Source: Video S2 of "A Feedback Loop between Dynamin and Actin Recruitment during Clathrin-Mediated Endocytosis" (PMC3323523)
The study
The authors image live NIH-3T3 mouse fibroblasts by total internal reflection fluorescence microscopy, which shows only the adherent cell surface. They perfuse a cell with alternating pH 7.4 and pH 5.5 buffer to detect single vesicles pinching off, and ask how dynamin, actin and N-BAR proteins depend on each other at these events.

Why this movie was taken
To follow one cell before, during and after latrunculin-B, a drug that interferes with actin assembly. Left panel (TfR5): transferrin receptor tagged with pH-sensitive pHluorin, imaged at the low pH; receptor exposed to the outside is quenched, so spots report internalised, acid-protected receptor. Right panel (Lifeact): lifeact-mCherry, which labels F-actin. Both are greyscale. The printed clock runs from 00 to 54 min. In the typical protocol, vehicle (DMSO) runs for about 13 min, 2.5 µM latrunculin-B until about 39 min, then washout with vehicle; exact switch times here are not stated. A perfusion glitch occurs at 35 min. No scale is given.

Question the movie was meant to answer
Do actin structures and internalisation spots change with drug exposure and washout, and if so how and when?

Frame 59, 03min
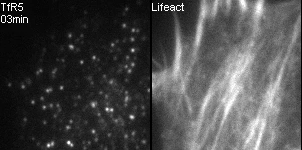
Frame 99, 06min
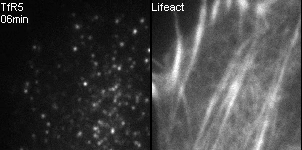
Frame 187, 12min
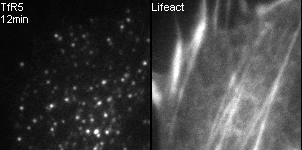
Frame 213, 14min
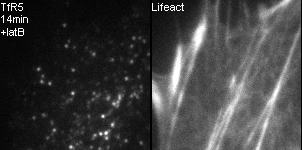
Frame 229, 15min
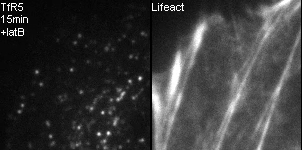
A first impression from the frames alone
A nearly stationary actin node seems to outlive the fibres it belonged to, through about 27 min of drug and into washout. The frames show a bright crossing or thickening low on the V's right arm before the drug. When the arms fail at 16-17 min, a small Lifeact focus remains at almost the same place. It stays there through 18-24 min, widens into the left-flank patch at 26-38 min, and strands radiate from it at 40-44 min. An actin-rich patch is still there at 45 min. The notes treat these as separate structures. Stable filaments or an adhesion that keeps nucleating actin could explain it. If so, this would be a latrunculin-resistant organising site that seeds regrouping. Continuity from the pre-drug crossing to the focus is inferred.

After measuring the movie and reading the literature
An actin spot outlives its fibre under latrunculin
In one fibroblast, one bright actin knot at the cell edge was pulled inward before the neighbouring cable slid away, probably sprang back, and then stayed put for about 25 minutes of an actin-blocking drug, but it faded before the drug was washed out and did not lead the recovery.

This concerns one actin node in one cell; no other movie of the paper shows actin. The tests that would decide its nature, an adhesion marker, photobleaching and repeats, cannot be run here.

Two parts of the first reader's claim fail. The node does not carry on into washout as a distinct structure: between frames 561 and 667 it dims from 155 to 118 while neighbouring cell signal stays at 83-88. And it does not seed the recovery: at washout the strong actin rise begins centrally, several micrometres away, while the node is still falling. The widened flank patch is mostly a second focus, first resolved about 19 px away at frame 369, which approaches and merges; the finger-like strands appear rooted there from frames 357-381 (by eye).

What holds is simpler. Before drug, two strands cross on the left flank, and the crossing is brighter than overlap explains: excess 90-101 grey levels against 35-45 for the two lower arms together, outlasting one arm. The accumulation then slides about 7 px inward around drug arrival. When the neighbouring thick bundle slides away at 16-17 min, a spot is left that settles about 9 px back over roughly two minutes. Interior patches moved no more than 2 px, though other fibres also moved.

Is it one object? A separate peak or shoulder is present in every kept frame across the snap. Trackers join the two in both directions from most starting frames, but not from frame 245, and decoys seeded within 8 px join equally well, 18 of 20. Tracking therefore cannot exclude two neighbours. I put one object at about 75%.

After the snap, the spot stays within about 3 px until frame 641, some 25 min in drug. Of 52 unlabelled maxima at frame 263, three could be followed to frame 631 without a jump; this is one. Surface receptor seen during the perfusion glitch is not raised there (0.97 of surroundings), and endocytic signal is not either (median 1.00), so a membrane fold or bleed-through is unlikely.

The leading reading is a persistent actin plug at an attachment or strand junction. Position, persistence and dimming are seen; recoil, tethering, adhesion and slow turnover are inferred.

The source paper already says 'only a few stable actin structures' remain, citing this movie and Figure 5B, which shows this cell and a flank focus unmarked. The nearest other paper reports small adhesions surviving latrunculin-B in 3T3 cells, though with F-actin lost; adhesion-positive actin patches follow cytochalasin. What is new is only one node's history.

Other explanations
1. Two objects: the old wedge left with the bundle and a nearby spot was revealed at 255-257. About 25%. For: decoys within 8 px are captured equally, 18/20; 0/9 from 245; only a shoulder at 251. Against: peak or shoulder in every kept frame, shifting smoothly.
2. Active drug-resistant polymerisation at the site as the main cause. About 10%. For: excess rose again at 501 (1.55 times cell signal). Against: late dimming and no lead in recovery. Needs FRAP.
3. Membrane fold or close contact, not F-actin. About 5%. For: beside retraction fibres. Against: glitch-frame surface TfR node/ring 0.97, inside the control range; a bright TfR spot scored 1.58 by the same measure.
4. Endocytic actin or bleed-through. Under 3%. TfR5 node/ring median 1.00 over 189 frames, above 1.5 in 6%; correlation with Lifeact node ratio -0.28.
5. Stage drift or saturation. Under 3%. Interior patches moved no more than 2 px; saturation affects the bundle, and the spot is isolated after 257.
Rivals overlap, so these do not sum to one.

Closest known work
NEAREST: PMC12386929 (passages opened). 3T3/U2OS cells in 1 uM latrunculin-B lost F-actin by 30 min yet small focal adhesions remained after 6 h; in A549 some residual stress fibres remained at 300 nM. Same: attachment-scale remnants persist. Differs: adhesion markers, fixed time points. AGAINST our reading as adhesion actin: there F-actin was lost while the adhesions stayed.
PMC4847871 (passages opened): cytochalasin B leaves actin patches in fibroblasts, 70-80% positive for paxillin, vinculin or beta1-integrin; patches disappear on recovery. Different drug, fixed chick cells.
PMC5070803 (passages opened): latrunculin-A nodes with DAAM1; on washout actin grows from them. Differs: nodes form after drug and do seed regrowth.
PMC5708734 (passages opened): native actin clusters vanish in 1-2 min of latrunculin A while some stress fibres last longer or fragment.
PMC3749209 (passages opened): strain sites on stress fibres recruit paxillin/zyxin without substrate attachment; no latrunculin found in the passages.
PMC3767655 (abstract only): staggered loss of adhesion proteins after Y-27632.
LEFT AS NEW: only the live history of one node in one cell.

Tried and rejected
Wide-window backward tracker: captured by the saturated bundle before 255. Narrow forward tracker from 99: diverted at 249. Tracker agreement as proof of identity: rejected, because decoys within 8 px do as well. Whole-field TfR registration for drift: correlations 0.18-0.54, not usable; replaced by local Lifeact matching. Fixed-patch correlation: node not exceptional. First persistence count included panel-label text; redone without it, 3 of 52 jump-free. Overlap of two fibres: rejected. Membrane pile-up and bleed-through: rejected. Seeding of recovery: rejected on time and place.

